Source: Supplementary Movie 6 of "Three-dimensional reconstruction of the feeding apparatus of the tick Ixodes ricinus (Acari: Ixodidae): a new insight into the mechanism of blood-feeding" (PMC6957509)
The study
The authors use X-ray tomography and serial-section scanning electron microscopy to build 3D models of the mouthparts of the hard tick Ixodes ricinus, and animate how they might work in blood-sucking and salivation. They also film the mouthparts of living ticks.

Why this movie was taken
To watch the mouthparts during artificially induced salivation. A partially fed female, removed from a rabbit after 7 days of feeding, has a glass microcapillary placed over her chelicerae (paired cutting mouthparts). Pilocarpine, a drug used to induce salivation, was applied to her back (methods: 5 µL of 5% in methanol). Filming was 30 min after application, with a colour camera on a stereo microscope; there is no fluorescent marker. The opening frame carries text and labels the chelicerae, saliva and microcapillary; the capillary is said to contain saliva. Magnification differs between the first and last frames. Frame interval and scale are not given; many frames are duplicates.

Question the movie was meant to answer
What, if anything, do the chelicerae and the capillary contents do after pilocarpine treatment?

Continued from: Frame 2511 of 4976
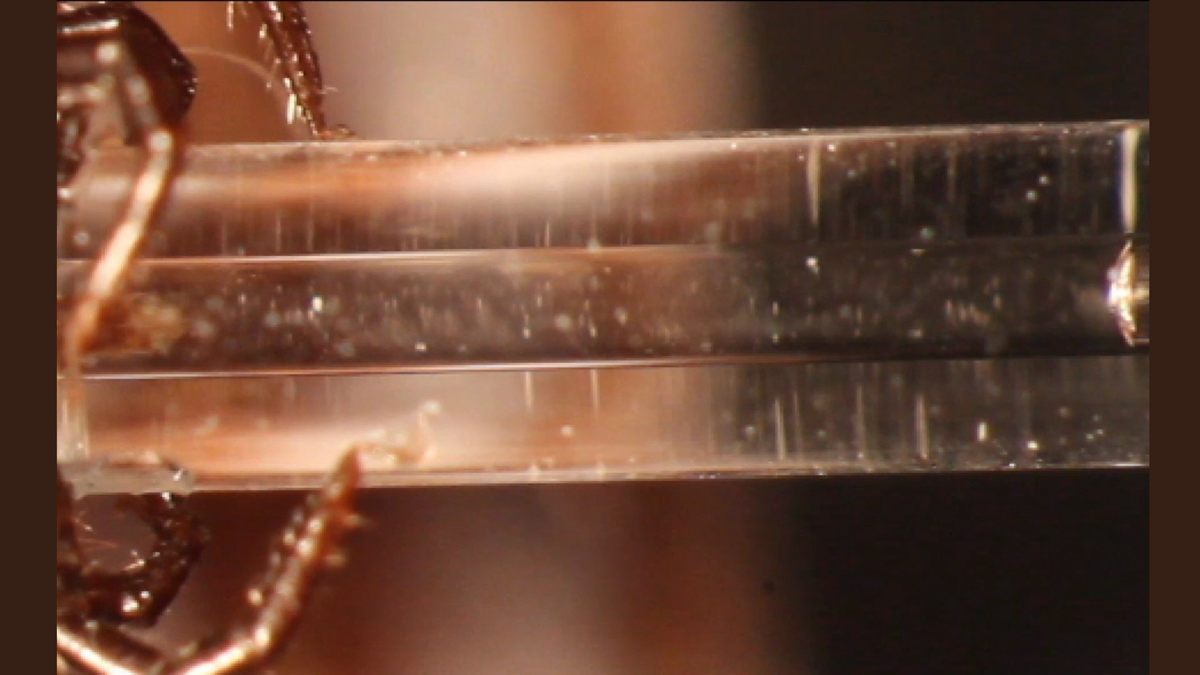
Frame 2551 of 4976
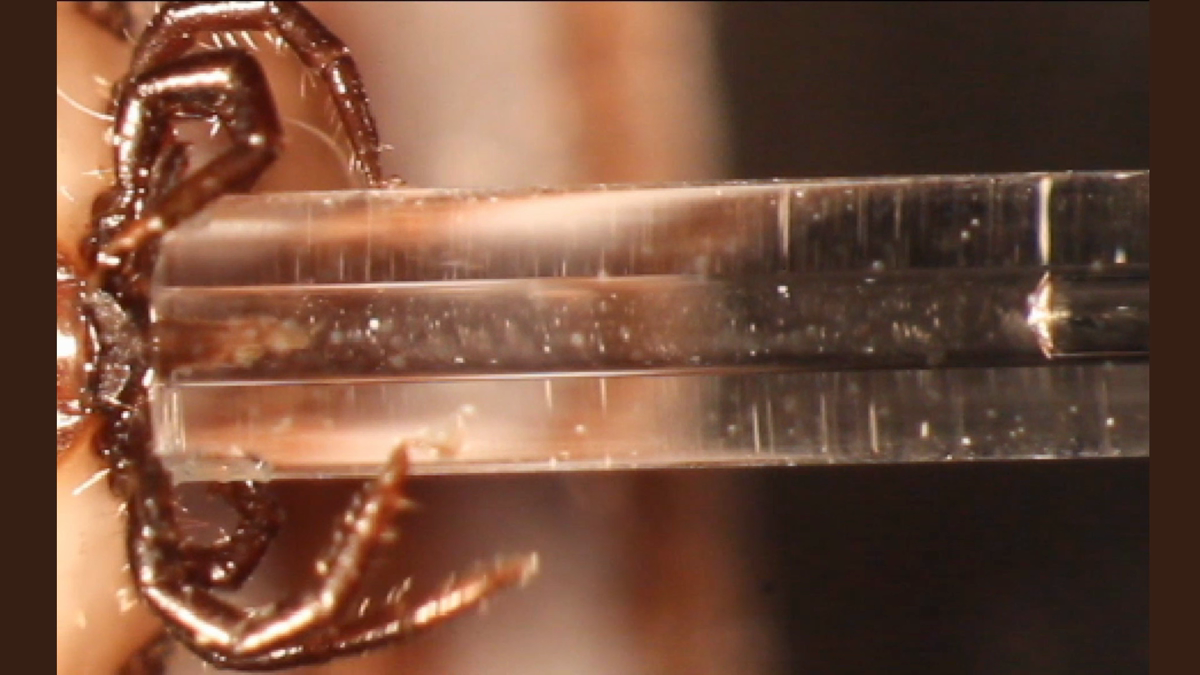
The tick extends one slender cheliceral tip while saliva delivery stays nearly stalled, a clear case of cheliceral movement without visible outflow. Allowing for the falling magnification, the fluid front keeps its place against marks on the glass. At the previous interval's average rate it should have gained about 0.15 bore width, enough to notice, so gland drive or duct release has probably paused briefly. Such a thin tip would displace too little fluid to move the front.

The cheliceral front stays put at first, then the tip advances quickly by nearly half a bore width and holds. A blunter portion remains behind, so this looks like one chelicera sliding past its partner or sheath, probably under haemolymph pressure, not the whole mouthpart base shifting.

The leg covering the mouthparts draws back before this stroke, showing the tip was indeed withdrawn. Another leg swings in beside the tube while the planted tarsus holds, so motor excitation continues as secretion pauses.

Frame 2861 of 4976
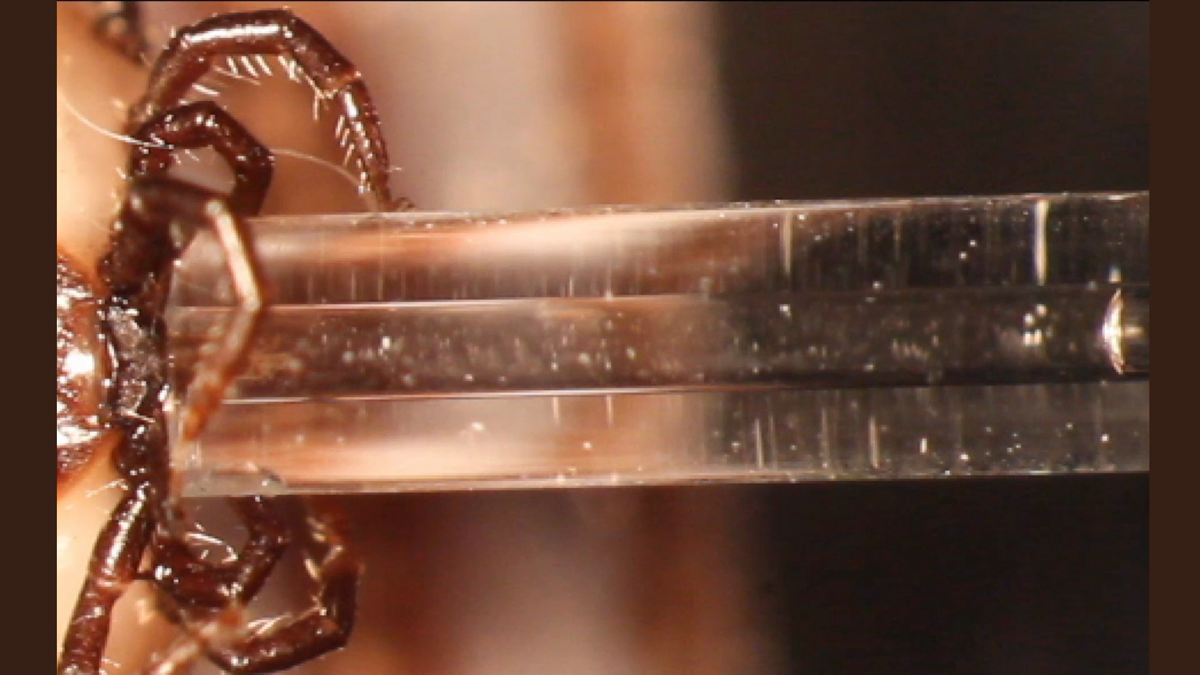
The glands resume delivery after the near-stall, so that was a pause, not the end of secretion. The saliva front moves slowly at first, then advances in uneven steps, with one more pause and a late quick step, to gain about 0.85 bore width against marks on the glass. Its average rate resembles that of the earlier fluctuating flow. The stalled edge overlapped a cluster of spots that stays behind on the glass as saliva passes, so the front may have stuck there. The preceding pause is therefore weaker evidence for reduced gland drive than I suggested.

The chelicerae keep stroking, at least five times: a tip bends sharply, straightens and pushes out, withdraws, and repeats smaller pushes and withdrawals to the end. The bend probably shows the toothed digits swinging outward. Saliva advances through withdrawals and extensions alike, and a push during one fast spell is matched by others during slow flow, again arguing against each slow stroke pumping a pulse.

Late on, one leg swings over the mouthparts while the planted tarsus releases and its leg folds. The strokes were already under way while that tarsus held, as was the renewed flow.

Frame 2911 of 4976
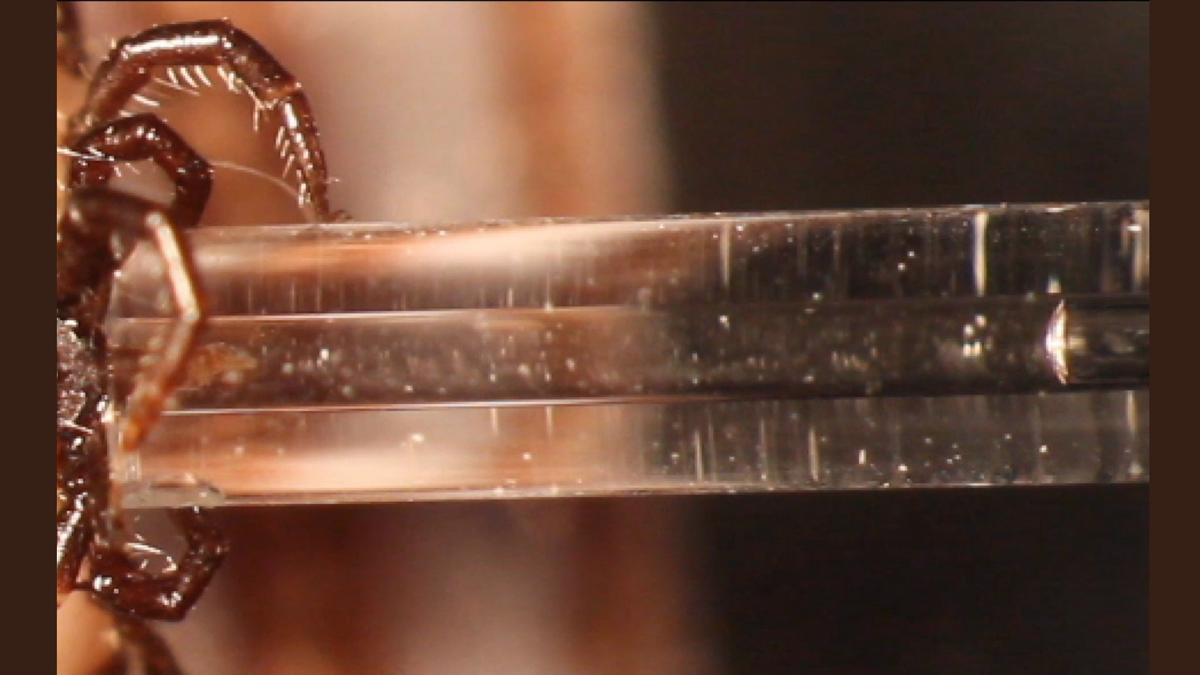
The tick pushes her cheliceral tips forward again while saliva barely moves. Measured against spots on the glass, the cheliceral front holds at first, then advances abruptly by about a quarter of a bore width and stays extended. The mouthpart base keeps its place at the tube mouth and the leg lying over it stays still. The chelicerae are therefore probably sliding on their own, driven by haemolymph pressure, and the tick is not simply shifting her body.

The exposed end also broadens and shows a jagged outline, probably the toothed digits coming into view by spreading or rotating. Sharper focus could contribute. In skin, such teeth would cut and grip.

The saliva front gains only about 0.06 bore width, less than half the previous average rate, and shows no jump with the push. This again argues against one visible pulse of saliva per stroke, though the interval is short. A free leg folds away early while the extension comes later, so the two movements are not tightly linked here.

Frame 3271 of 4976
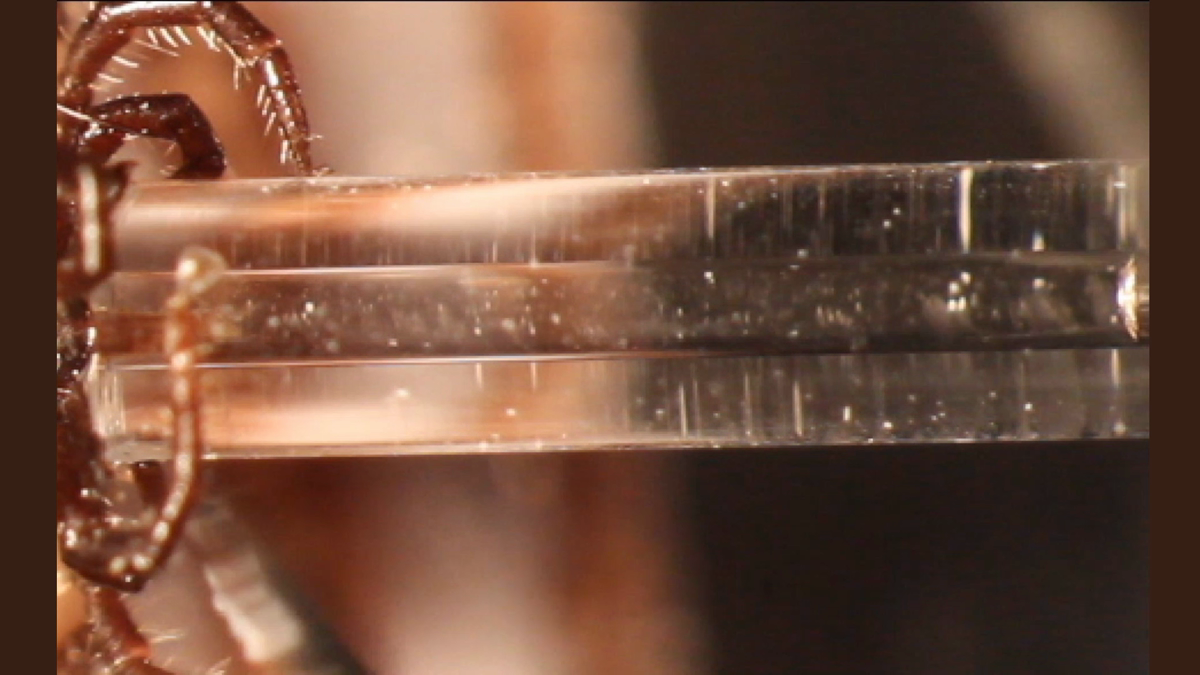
The glands resume near-typical delivery after the short slow spell. The saliva front gains about 0.9 bore width against spots on the glass, without falling back. Most comes in fairly even steps, and the last two are roughly half as large. The average rate matches the interval of recovery before that spell, again suggesting sustained secretion with fluctuating drive or release.

The chelicerae first advance only slightly, while their broad, jagged end narrows to a bent tip. This fits the toothed digits rotating or closing, though a change in viewing angle could do the same. A leg then hides them, so strokes during most of the flow cannot be followed. The partly exposed tip ends near its starting position, so protrusion cannot account for the added saliva.

The obscuring leg plants its tarsus across the glass, spreading its translucent pad, while another sweeps freely below. An experimenter's tool then reaches among the legs, and the leg previously covering the mouthparts is drawn aside. That late change may be handling rather than pilocarpine-driven movement, and the tool could also have affected the slower flow.

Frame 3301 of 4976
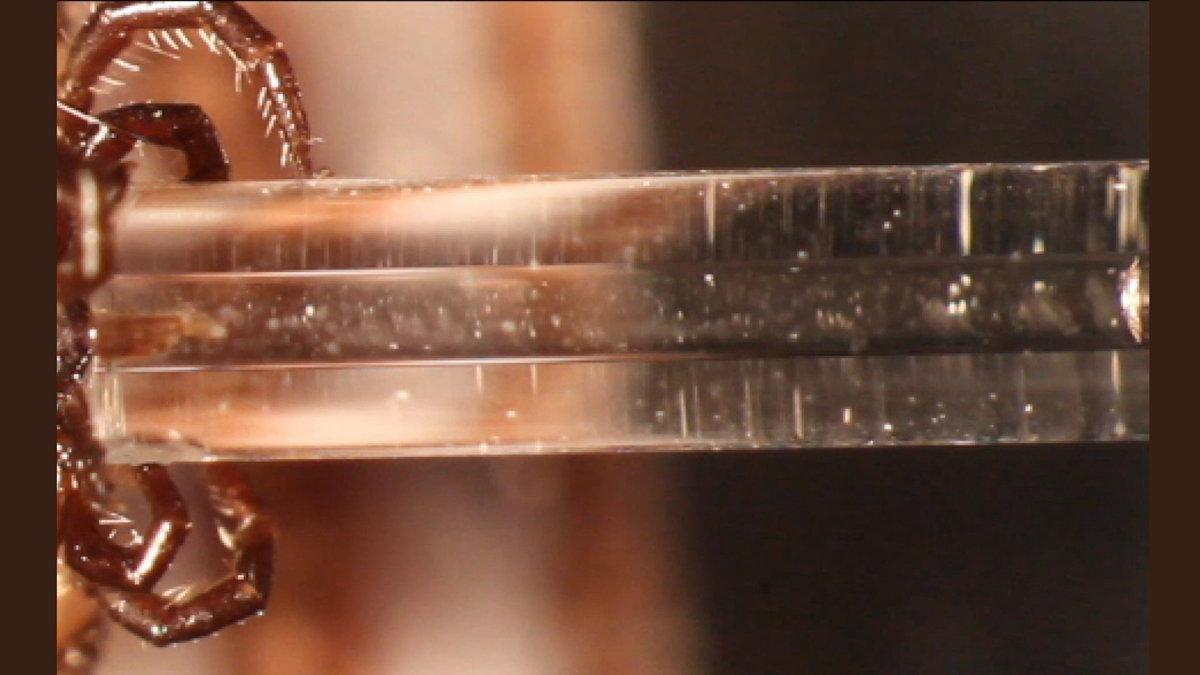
The tick's mouthparts come fully into view as an experimenter's tool clears the remaining leg from the tube. Once exposed, the streaked shafts and slender, uneven tips keep the same extension, so they neither protrude nor retract visibly in response to handling. This suggests that cheliceral strokes are intermittent and not a simple reflex to leg disturbance, although one short contact is weak evidence.

This is the leg that had planted its pad across the glass, a different one from the overlying leg already drawn aside. It and a neighbouring leg end folded beneath the tube. The tool may have pushed them there or triggered flexion, so this is not evidence of pilocarpine-driven movement.

The saliva front barely advances against marks on the glass and does not fall back. At the previous average rate it should have gained only about 0.07 bore width, so outflow may have slowed, but this interval is too short to show that secretion paused.

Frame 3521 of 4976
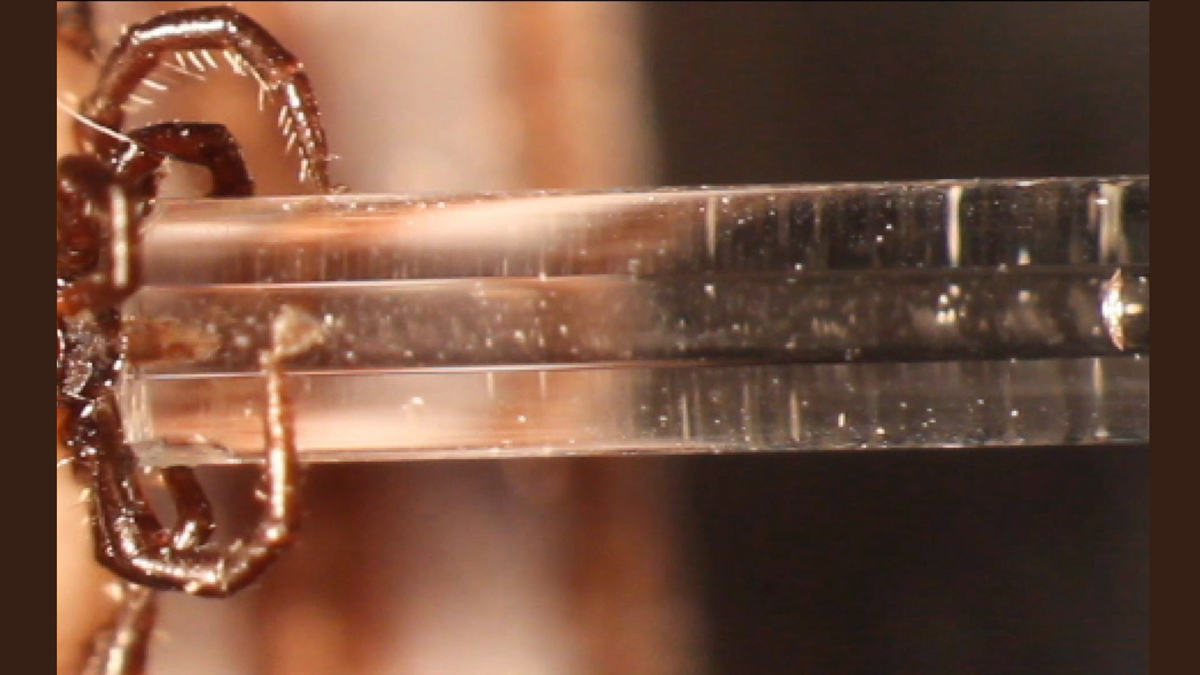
The tick appears to take fluid back before refilling the tube, the first clear reversal of flow. Against fixed marks on the glass, the saliva front falls back by roughly 0.4 bore width over the first half of the interval, and its meniscus becomes deeply concave, as expected of a surface drawn backwards over wet glass. It then regains about half that distance abruptly and the rest slowly, flattening as it goes. Meanwhile a glint at the tube mouth, probably the rear surface of the fluid, moves into the tube as the front falls back and returns outward when the front rebounds. Both ends drawing inward means the column is losing volume from within, not sliding along the tube. Pharyngeal suction through the mouthparts is therefore the likeliest cause; feeding ticks are known to take up fluid as well as salivate. The sudden rebound could be release of that suction, expulsion, or renewed secretion.

The chelicerae keep stroking meanwhile, about four times. They lie withdrawn during part of the fall-back, and one is fully out as the front rebounds. Their displacement is too small to cause either change.

The front therefore reports secretion minus any uptake, so the earlier stalls I read as reduced gland drive could instead reflect suction balancing secretion. The fall-back begins just before a leg replants its tarsus on the glass, so that step did not trigger it.

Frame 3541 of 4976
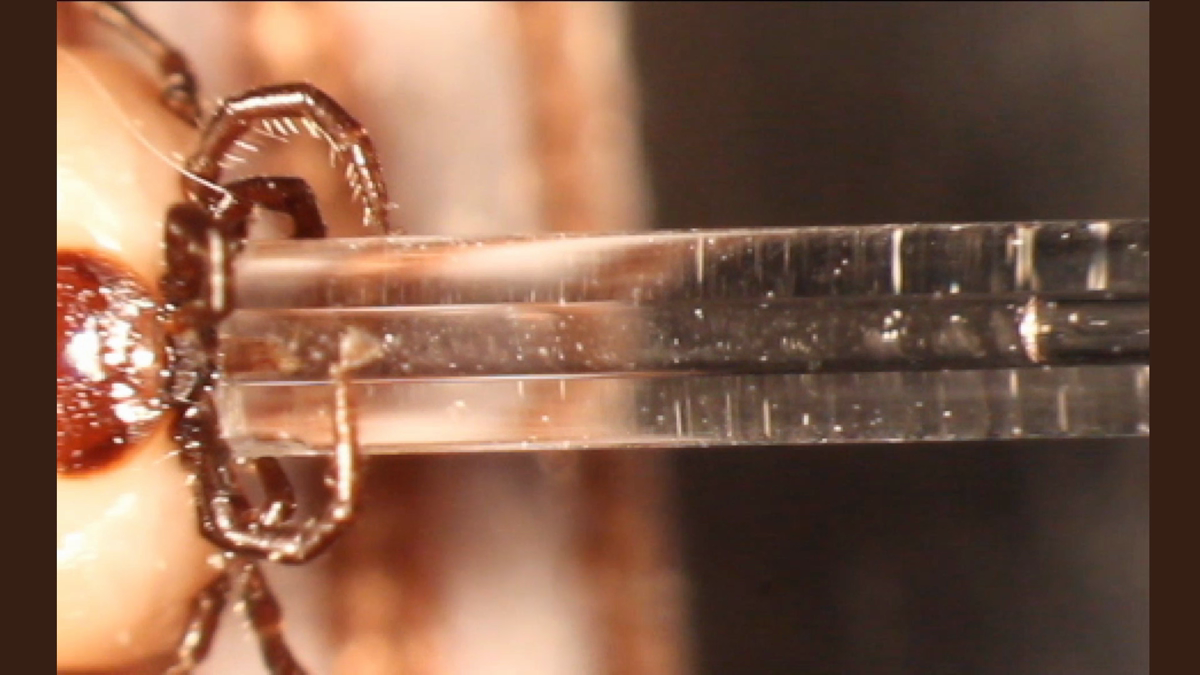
The tick is between visible bouts of activity: she neither adds nor takes back a detectable volume of saliva, and her legs are still. Allowing for the falling magnification, the saliva front keeps its place against marks on the glass, so the earlier fall-back has not resumed. Even at the usual outflow rate it would have gained only about 0.05 bore width. This short hold therefore fits slow secretion, a pause in the gland drive, or secretion balanced by suction.

The cheliceral tips stay extended to about the same depth, with no clear stroke. Their end looks slightly narrower and more uneven midway, which could be a small digit rotation, but the change is too near the limit of detail to call.

The planted tarsus keeps its pad spread on the glass. The wider view brings in her hard, dark scutum and the pale, swollen body wall beside it. In female hard ticks, the rigid scutum covers only the front of the back, leaving softer cuticle to stretch with the blood meal.

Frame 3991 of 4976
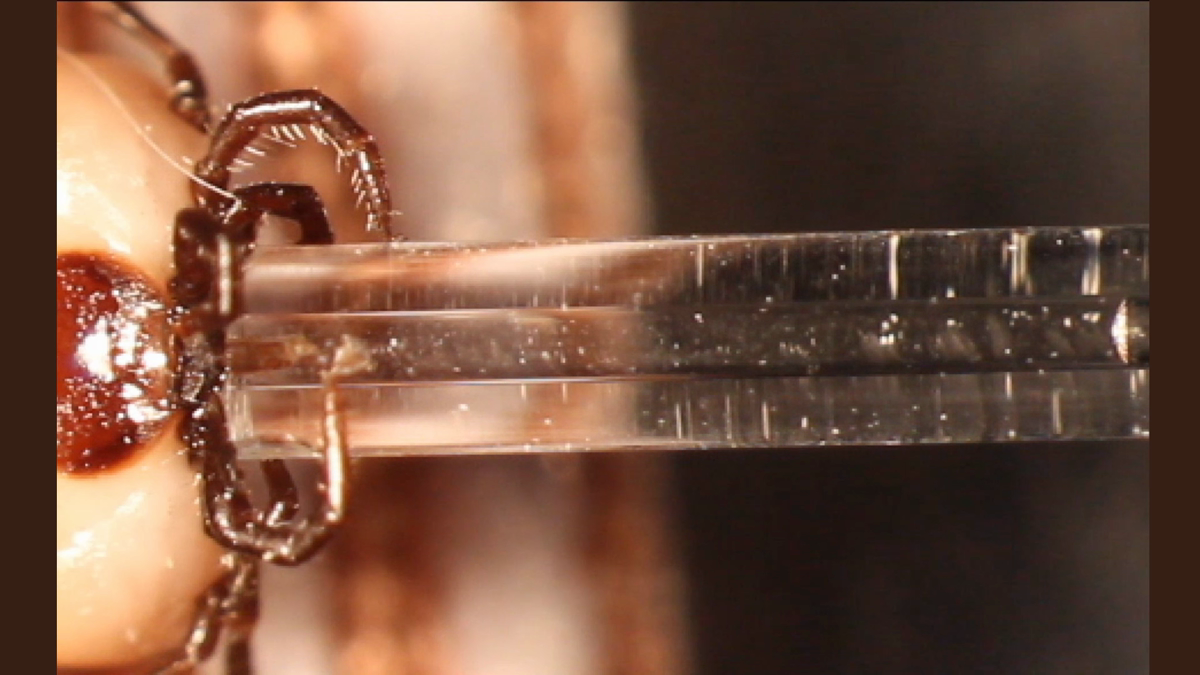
The glands return to sustained delivery, and the tick shows no further sign of taking fluid back. The saliva front gains about 1.3 bore widths against fixed marks on the glass, in nearly equal steps, and passes spots there without sticking. The average rate nearly matches the earlier steady spell, so the reversal did not mark exhaustion of the glands. Suction may have been brief or at least outweighed by secretion here, and a constantly leaking tube mouth now looks less likely.

The chelicerae keep moving throughout. Their tips repeatedly push toward the pad on the glass, by up to about half a bore width, and draw back to uncover a bright, blunt front that is probably the hypostome; one longer rest comes early. The pad hides the furthest reach, so strokes cannot be counted exactly. Flow stays even across strokes and rest, which again suggests that secretion does not depend on individual strokes.

A free leg folds in beneath the tube, sweeps out alongside it and is then drawn away, with no matching change in flow. This again separates limb activity from gland output, even if pilocarpine excites both. The planted tarsus keeps its pad spread but slips slightly back along the glass.

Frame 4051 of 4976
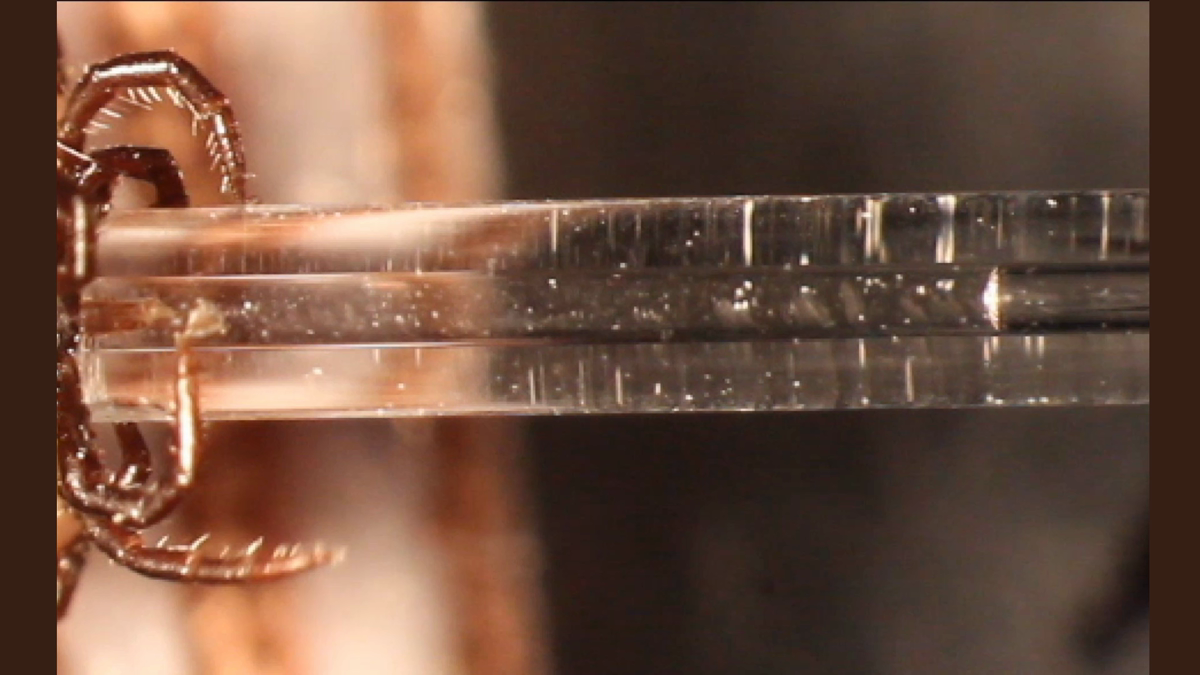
The glands keep up the steady delivery seen over the previous interval. Measured against marks on the glass, since the view pans along the tube, the saliva front gains roughly 0.15 to 0.2 bore width in small steps and never falls back. That is about what the previous rate predicts, so the acini are probably under continuing drive, and any suction is too weak to reverse the flow.

The chelicerae make no clear stroke in this short interval. Their shafts and paler, uneven tips keep about the same depth inside the tube mouth, but the moving view and the pad ahead of them would hide a small or brief one, so this is a lull at most.

The tick's motor activity is confined mainly to one free leg, which swings forward, draws back, then reaches out again beside the tube, with no matching jump in saliva. The planted tarsus keeps its pad in place throughout. Pilocarpine-driven excitation or searching for a foothold could explain the sweeps.

